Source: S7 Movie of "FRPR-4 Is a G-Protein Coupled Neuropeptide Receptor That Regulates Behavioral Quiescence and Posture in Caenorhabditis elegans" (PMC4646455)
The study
The authors examine FRPR-4, a G-protein coupled receptor, and FLP-13 neuropeptides as its possible ligands, using cell culture assays and worm genetics. In worms they change the levels of the receptor and the peptide and examine quiescence and body posture during locomotion.

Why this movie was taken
It belongs to a set of movies comparing the crawling of different genotypes. It shows one first-day adult hermaphrodite-stock worm on an unseeded (food-free) agar plate, filmed with a monochrome camera on a stereomicroscope. The worm carries the flp-13(tm2427) deletion and a transgene overexpressing frpr-4 (partly GFP-tagged) under the twk-16 promoter, used to target the DVA neuron. The opening label reads "flp-13(-);DVA:frpr-4 Over-Expression". The caption calls the strain NQ756, but the strain list gives this genotype as SJU20. Single greyscale view; no fluorescence is shown. Played at 8 times real speed; no clock in the frames shown, and no scale or frame interval given.

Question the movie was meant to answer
What posture, in particular what depth of body bends, does a worm of this genotype adopt while crawling?

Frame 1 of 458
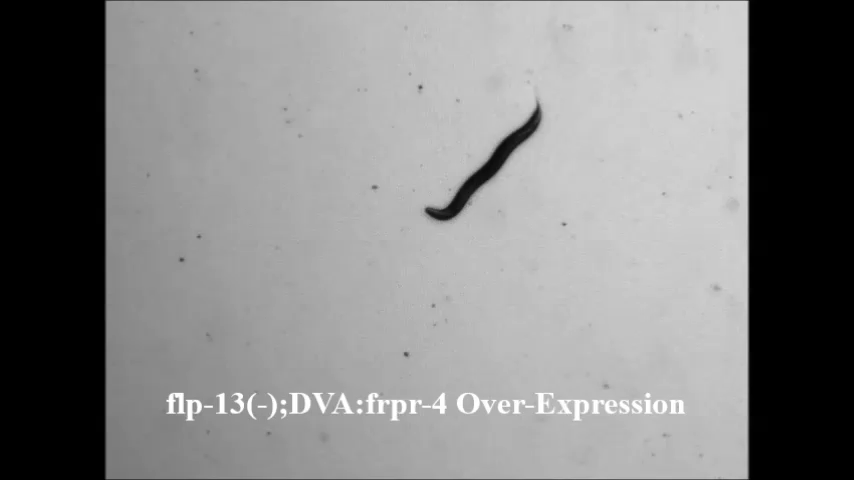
The worm crawls by passing dorsoventral bends along its body as it lies on its side. In C. elegans generally, cholinergic motor neurons contract body-wall muscle on one side while GABAergic neurons relax the opposite side, and stretch feedback helps carry each bend to the next segment. DVA, a single interneuron with its cell body in the tail and a process running forward to the nerve ring, senses body bending and tunes bend depth, partly by releasing the neuropeptide NLP-12 onto motor circuits.

This worm carries extra FRPR-4, aimed at DVA, but lacks FLP-13 peptides, a candidate ligand made by ALA and other neurons. If excess receptor alters posture only when FLP-13 activates it, bends should stay near normal here. Deep bends would instead suggest another ligand, or ligand-independent signalling.

At this moment the muscles hold a shallow wave: the trunk is nearly straight with gentle undulations, while the blunt end, probably the head, is cocked more sharply to one side, and the thin, whip-like tail curves at the other end. The worm is neither coiled nor deeply flexed. One frame cannot show whether it is moving, or whether this posture is typical; a head bend this sharp could be ordinary steering.

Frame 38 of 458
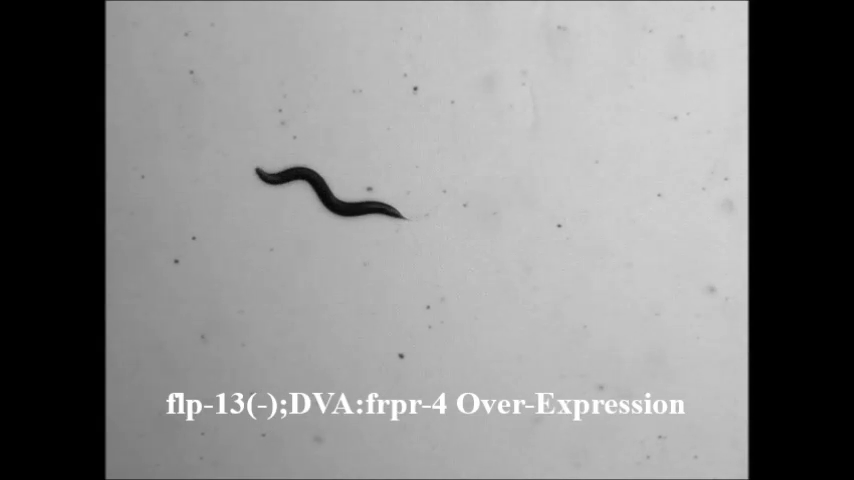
The worm builds up its crawling wave and speeds up, as its motor circuit begins to pass each bend from head to tail. At first the trunk is nearly straight and slides forward by only about 2% of body length per frame; head swings then fill the trunk with bends, and the pace roughly doubles. The blunt end leads throughout, which supports calling it the head, and the worm advances about one body length. A deep bend forms behind the head, then moves back through the trunk to the tail while staying almost fixed on the agar. The body slides through its own curve with little slip, as happens when well-coordinated muscle contractions push against the surface. In C. elegans generally, B-type motor neurons drive this forward wave, with stretch feedback linking neighbouring segments.

Bends are deeper than in the first posture, but the wave stays open and never folds into a coil. Heading swings by about 60 degrees over the interval, so head bending is probably biased to one side. So far, excess FRPR-4 without FLP-13 gives no obvious exaggerated posture, which fits a need for the peptide, though a control worm is needed to judge this.

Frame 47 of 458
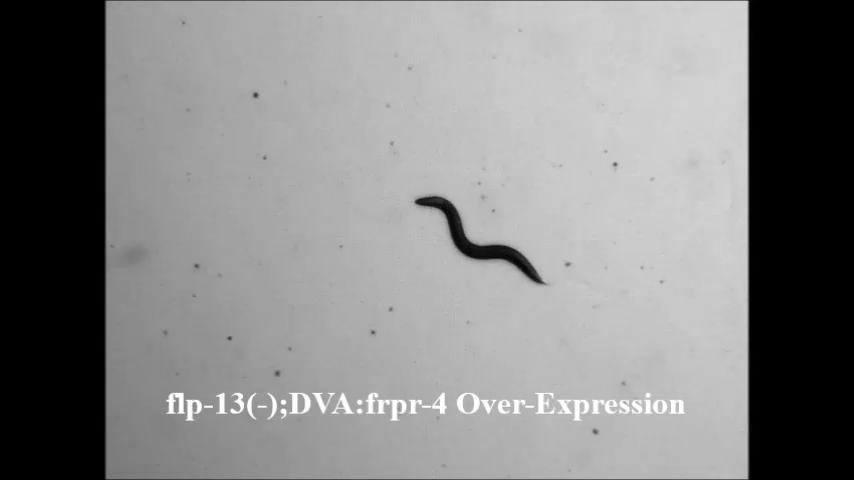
The worm's head motor circuit switches sides, and the body-wall muscle behind it carries the resulting bend backward. The head first swings to one side until it stands almost at a right angle to the trunk. The tip then curls back, and by now it bends the other way. In C. elegans generally, head motor neurons such as SMD and RMD drive these alternating swings, which seed the body wave and set direction.

The neck bend becomes a bend in the front half of the trunk, holding its place on the agar while the worm slides forward by roughly a third to half its length. The field moves with the tracking, so this progress is judged against specks on the agar.

The bend behind the head is steep, but those farther back stay shallower and no part folds on itself. That looks more like a wide head sweep than exaggerated flexion along the body, so there is still no clear sign that excess FRPR-4 alone deepens the wave.

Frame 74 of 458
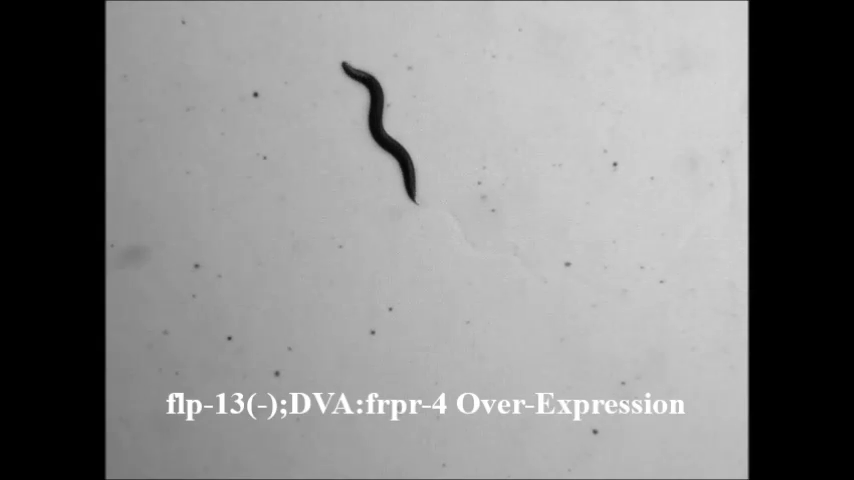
The worm's motor circuit produces two regular, complete cycles of forward crawling. The head swings to one side and back twice, and each swing becomes a bend that the trunk follows to the tail. The worm advances about one end-to-end length, so that the tail tip now lies roughly where the head began. It leaves a sinuous groove that preserves its earlier curves, further evidence that the body follows the head's path with little slip.

Heading shifts gradually, by about 30 degrees and in the same sense as before, without a reversal or sharp turn. In each cycle the head bends more strongly toward the new heading than away from it, so biased head bending is probably steering the worm.

Bends remain open, and the rear half is about as deeply curved as at the start. Over repeated cycles, excess FRPR-4 without FLP-13 still does not visibly exaggerate flexion. That fits a need for FLP-13, but weak transgene expression in DVA could look the same, and expression is not shown here.

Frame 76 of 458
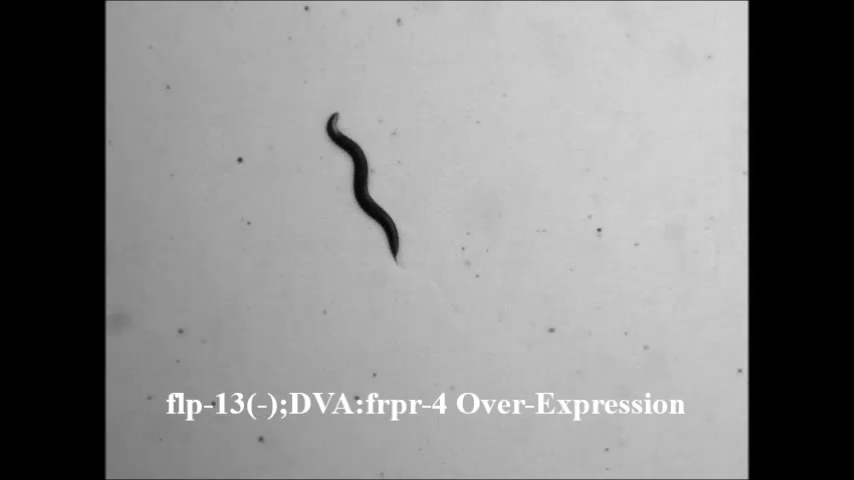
The worm's head motor circuit reverses its bend, starting the next half-cycle before the trunk has moved far. The head first points outward along the line of the neck, then curls to the opposite side until its tip stands at nearly a right angle to the neck. Judged against specks on the agar, the worm gains only about a tenth of its length or less, while the trunk bends stay almost in place and the body slides through them. Muscle on the newly concave side of the head is probably contracting while the opposite side relaxes. The paler tissue in this end fits the pharynx, ahead of the darker, granule-filled intestine, and strengthens its identification as the head.

This steep bend is confined to the head and neck; the trunk keeps its open wave. It therefore looks like a normal head swing, and adds little evidence about whether FRPR-4 can deepen body bends without FLP-13.

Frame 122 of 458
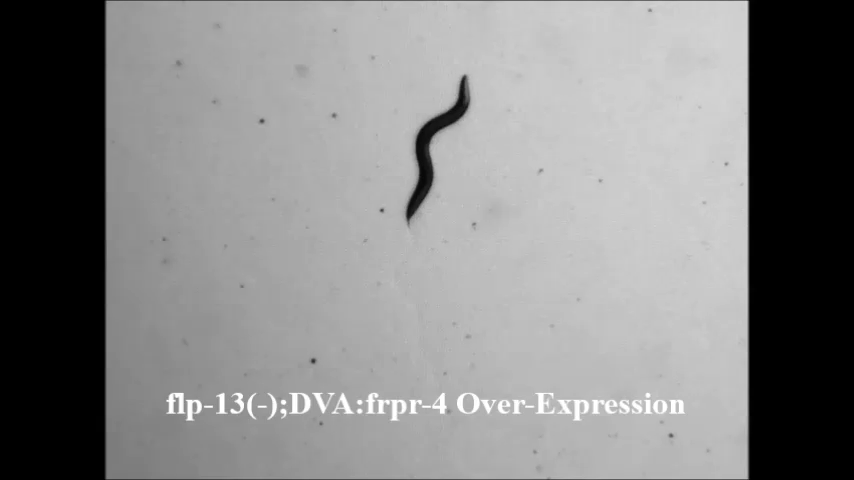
The worm steers through a gentle turn without interrupting its forward rhythm. About three and a half undulations carry it roughly one and two thirds end-to-end lengths, with no reversal or coil, while its heading swings by about 45 degrees in the same sense as before. The turn is spread almost evenly over the interval.

One bend shows how it works: it starts as a wide head swing toward the inside of the turn, becomes a strong midbody bend, then reaches the tail. It stays almost fixed against agar specks while the body slides through it. The other inward swings are about as strong, and most exceed the outward ones. Head motor neurons are probably biasing muscle contraction toward the inside in each cycle, and the trunk circuit copies the bias backward.

This midbody bend is among the deepest so far, but the rear half is somewhat shallower by the end. Flexion that opens as it passes backward fits steering better than a lasting increase in bend gain, so excess FRPR-4 without FLP-13 still shows no persistent effect on posture. Subtle deepening would need measurement against controls.

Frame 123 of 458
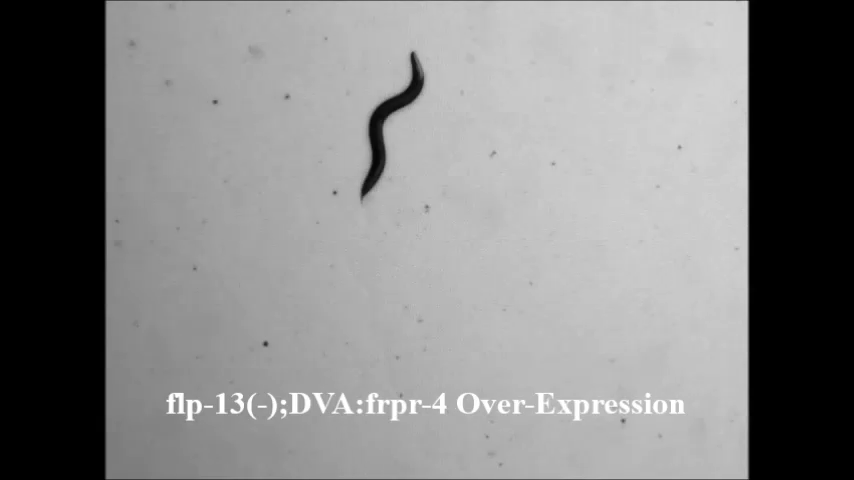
The worm's latest bend passes from the head into the neck, and the head's own bending begins to ease. The bend is deepest a little farther from the nose than before, while the tissue nearer the tip has straightened. The tip points farther toward the concave side mainly because the head slides forward around the curve. Muscle contraction is therefore probably shifting to the segments behind the head, perhaps ahead of a change of side. Measured against agar specks, head and tail each gain about 5% of body length, and most of the apparent displacement is the plate moving under the camera. The trunk bends stay almost fixed on the agar, so the body is still sliding through its own curves with little slip.

The neck bend is about as deep as before, and the midbody and rear bends keep their open shape. A step this small is one phase of an ordinary head swing. It neither strengthens nor weakens the view that excess FRPR-4 without FLP-13 leaves body bends without obvious exaggeration.

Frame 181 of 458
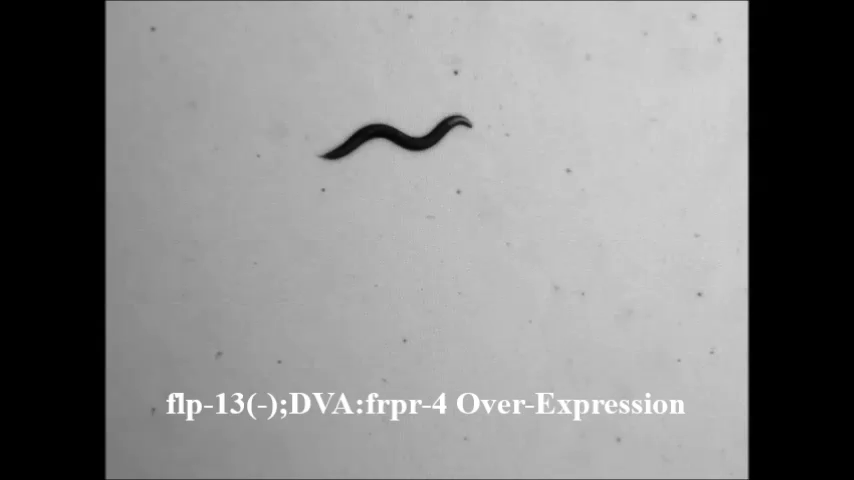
The worm keeps its forward rhythm while steering through a wide arc, its heading turning by about 60 degrees as it travels a little over two end-to-end lengths, judged against agar specks. Almost half of the turn comes in the first third: the head bends away from the new heading, then swings strongly toward it, and the front of the trunk forms a deep, open bend. The turn then slows but does not stop, and it gathers again near the end. Strong inward head swings recur in every cycle, usually deeper than the outward ones. Head motor neurons are probably biasing muscle contraction to that side; whether it is dorsal or ventral cannot be told here.

Each strong bend opens as it moves back. By the end, the trunk and rear carry moderate, alternating bends of similar depth, so the slightly shallower rear at the start was transient. With no coiling or folding seen, excess FRPR-4 without FLP-13 still shows no sustained exaggeration of posture, although a control comparison is needed to exclude a small change.

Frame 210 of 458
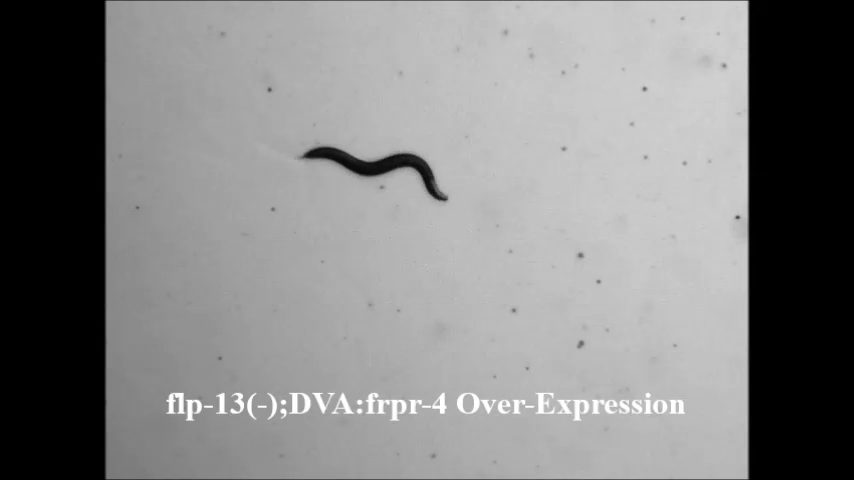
The worm's motor circuit runs about two more forward cycles without pause or reversal, carrying it slightly more than one end-to-end length against the agar specks. Its heading turns by roughly 25 to 30 degrees, still in the same sense. The head alternates sides, and its latest swing toward the new heading bends the neck and front trunk steeply. The inward swings of this stretch are all about equally deep, and each is deeper than the outward swings between them. Head motor neurons are therefore probably biasing muscle contraction toward the inside of the turn cycle after cycle, not in one burst.

One bend can be followed from the head to near the tail. It stays almost in place on the agar, drifting back only slightly, so the muscle wave still grips the surface well. It does not deepen as successive trunk segments take it up. If excess FRPR-4 strongly raised bend gain through DVA, trunk bends should probably be exaggerated as well as the head swing. Their open shape still fits a need for FLP-13, though without a control or visible transgene expression the evidence remains indirect.

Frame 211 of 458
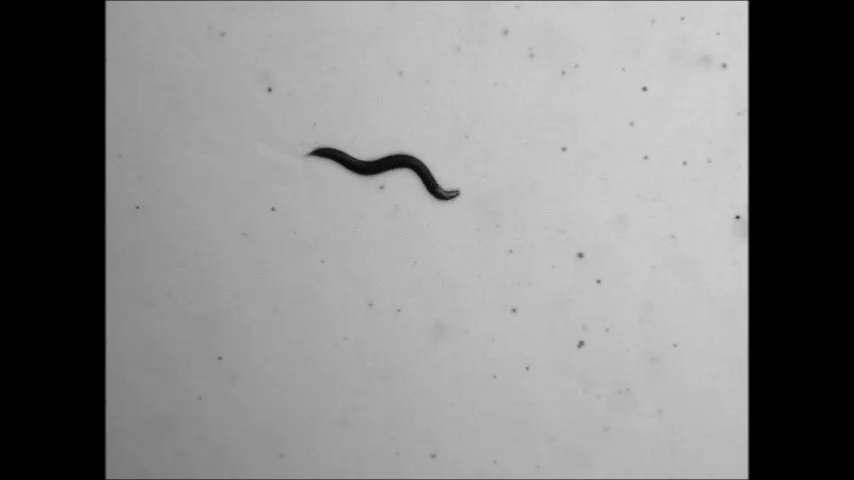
The worm's head motor circuit ends the deep swing noted just before and bends the head the opposite way. The tip had only begun to hook out of the steeply angled neck; now the whole pale, pharynx-containing end curves to the other side. Muscle on the newly concave side is probably shortening as the opposite side relaxes, which in C. elegans generally involves alternating activity of head motor neurons.

The agar specks hold still, so the movement is the worm's own: the swinging head tip moves by a little under a tenth of body length, while the tail advances by only about 5%. The trunk's bends drift back only slightly as the body slides through them, indicating good grip.

Behind the head, the front trunk keeps an open curve rather than tightening. The steep swing therefore ended with a normal-looking change of side, not lasting flexion, but this single phase adds little evidence about whether FRPR-4 needs FLP-13.

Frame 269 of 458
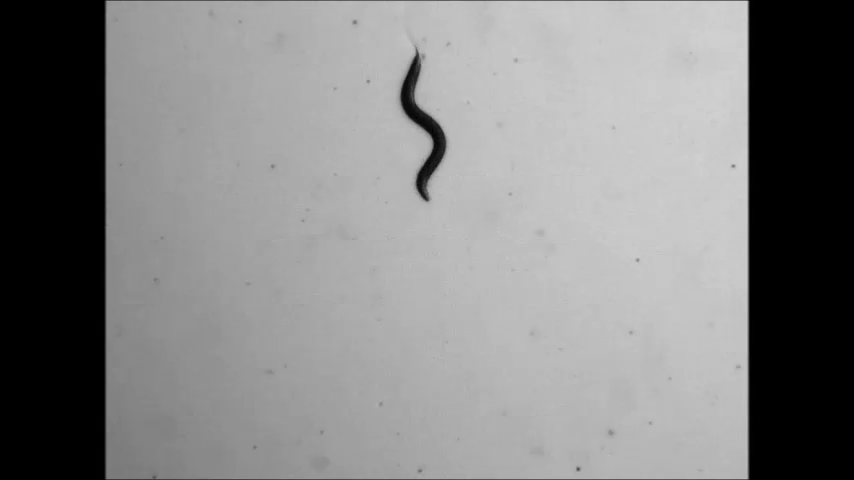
The worm keeps crawling forward while steering through its largest turn yet, swinging its heading by about 70 degrees as head and tail each advance roughly two end-to-end lengths against the agar specks. The turn is spread over several undulations, with no reversal or coil in view, and eases near the end.

The head still swings both ways. Early on, the neck bends steeply toward the inside of the turn while the tip hooks outward; midway, the tip itself curls inward. Head motor neurons are probably adding a lasting inward bias to the ordinary alternation. A bend formed behind the head midway is later found near the tail at almost the same place on the agar, so grip remains good.

As the heading steadies, the trunk carries a regular wave, its midbody and rear bends deeper than at the start but still open. This variation with steering gives no clear sign that excess FRPR-4 without FLP-13 raises bend gain, though a modest increase would need control worms to exclude.

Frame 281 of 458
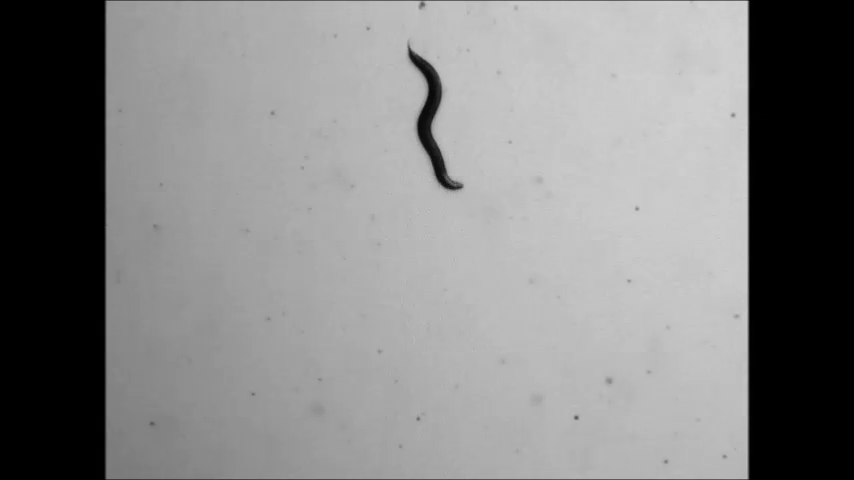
The worm's trunk comes to a brief stop while its head motor circuit stays active, so head movement separates for a moment from the travelling trunk wave. The body first slides forward roughly a quarter of its length on bends fixed in the agar. The head extends, then curls to the opposite side as usual, but that curl is not carried into the trunk. The trunk then stands still for about three frames while the curl relaxes and the front trunk straightens. As the head hooks back nearly at a right angle to the neck, the trunk starts to creep forward again, at under half its usual pace, so the tail gains only a few percent of a length over this second half. The steady turn also halts, and the heading swings slightly back.

Forward drive to the trunk has probably dropped, while neurons such as SMD and RMD still bend the head. This may be exploratory searching or the lead-in to a reversal or turn; the frames cannot yet say which.

With a shallow, open front trunk and strong flexion limited to the head, the pause gives no sign of FLP-13-independent deepening by FRPR-4.

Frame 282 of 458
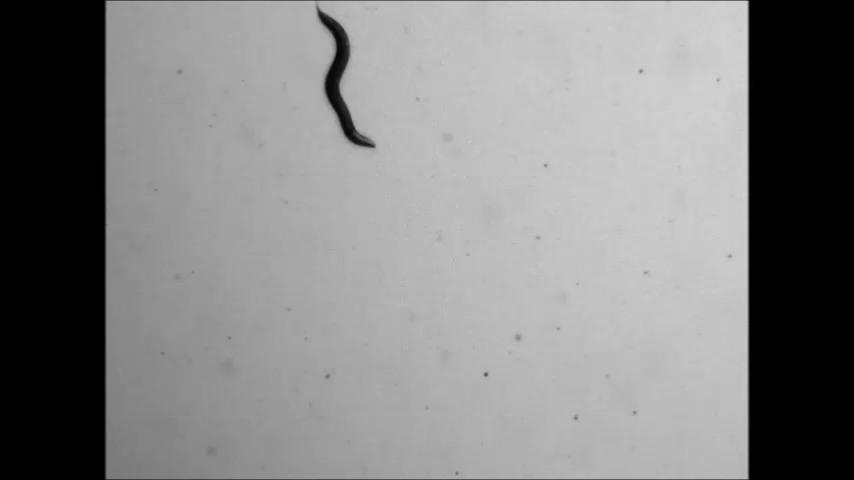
The worm's trunk is slowly starting to move again as its hooked head opens. The tip, bent nearly at a right angle to the neck, now points more nearly along the body, while the bend becomes stronger just behind it, in the neck. Muscle contraction is therefore probably easing in the head and shifting to the next segments, as at the start of an ordinary travelling bend.

Most of the apparent displacement is the plate moving under the camera. Measured against the agar specks, trunk and tail slide forward by a little under 2% of body length, about half the usual step, while the trunk bends themselves stay almost fixed. The worm is thus creeping forward, not reversing. This points to weak but returning forward drive, although one small step cannot show whether full crawling will resume.

The trunk holds its open bends without tightening, so the slow phase adds no evidence that FRPR-4 deepens flexion without FLP-13.

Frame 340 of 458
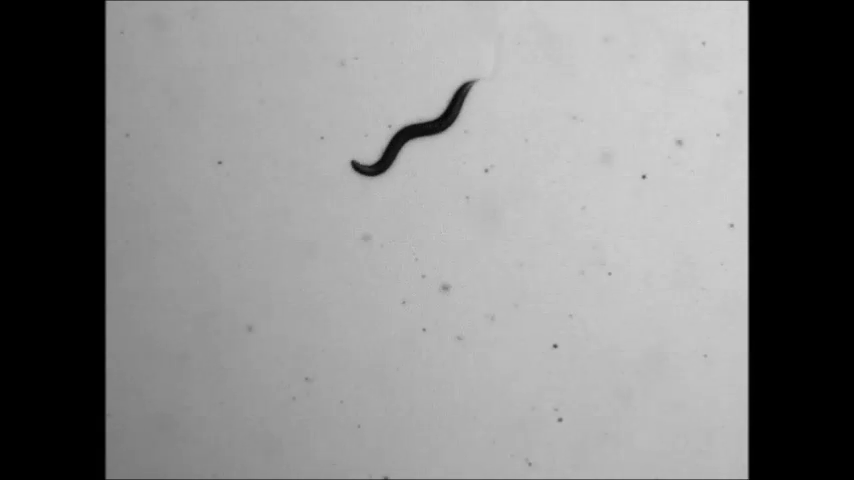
The worm resumes forward crawling, so the pause was a brief lapse in trunk drive, and no reversal is seen. The hook in the head fades before reaching midbody, but the next head swing, to the opposite side, passes into the trunk, showing head and trunk recoupled, probably as forward premotor neurons such as AVB regain activity. Recovery is not quite smooth: after speeding up the trunk hesitates once more for a frame or so, then holds a fairly steady pace. Judged against agar specks, head and tail advance nearly two end-to-end lengths.

After about a third of this stretch, the turn gathers again in its earlier sense, reaching roughly 70 to 80 degrees in all. The steepest neck bend, nearly a right angle, points into the turn, probably reflecting biased head motor output. That bend later lies at midbody, almost unmoved on the agar but more open.

Deep flexion therefore starts at the head and relaxes as it passes backward. The regular, moderate trunk wave still gives no clear sign that excess FRPR-4 exaggerates posture without FLP-13.

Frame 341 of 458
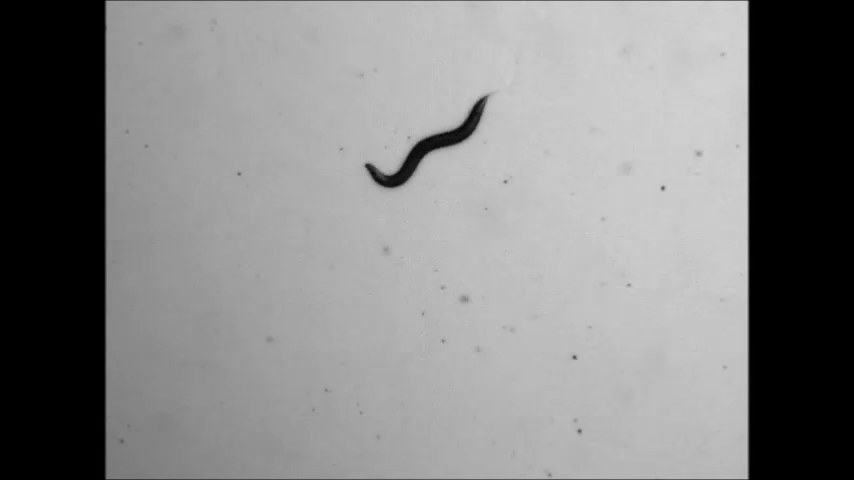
The worm keeps sliding forward as its latest head bend passes back into the neck, the first step by which a head swing becomes a trunk bend. The head tip advances by about 5% of body length against the agar specks and the tail by slightly less. Most of the apparent displacement is the plate moving under the camera. The neck bend stays almost fixed on the agar while more of the pale, pharynx-containing head emerges beyond it, now straighter and pointing farther toward the bend's inside. Muscle contraction is therefore probably shifting to segments just behind the head as the head's own muscles ease, perhaps before the next change of side.

The neck bend is close to a right angle, but the midbody and rear curves hold their place and open shape. The continued advance supports recoupled head and trunk drive after the pause. A step this small says little about whether FRPR-4 can deepen bends without FLP-13.

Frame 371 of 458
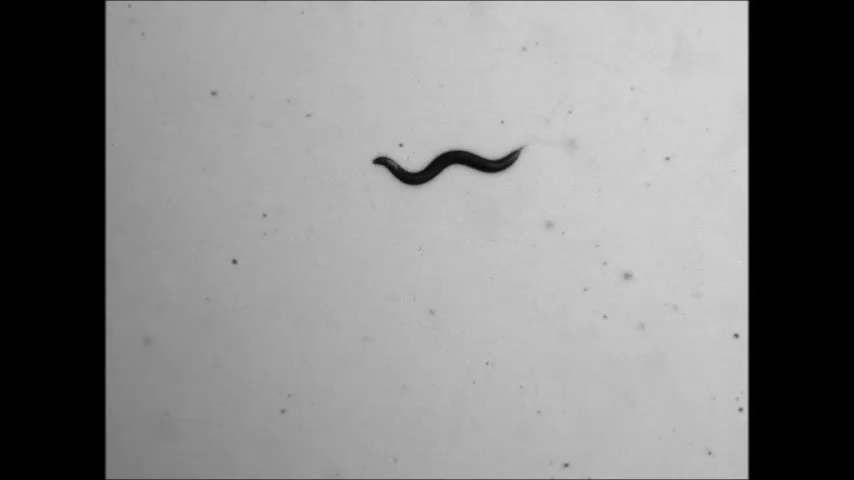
The worm's forward motor circuit runs two very regular cycles. Each carries head and tail about half an end-to-end length against the agar specks, so the tail tip ends close to where the head began. This steady pace without pause or reversal suggests that forward drive to the trunk has fully recovered.

The worm's heading turns by only 20 to 25 degrees, mostly early and toward the side of the steep neck bend noted before, so the head's steering bias is probably fading. Head swings become more even, and the newest neck bend is somewhat more open.

A bend formed in the neck midway now lies near the tail, shifted back on the agar by only about 5% of body length and visibly more open. Bends thus still relax as they pass backward. The resulting wave, with about one and a half moderate undulations along the body, shows no obvious exaggeration from excess FRPR-4 without FLP-13, though a modest effect would need control worms to detect.

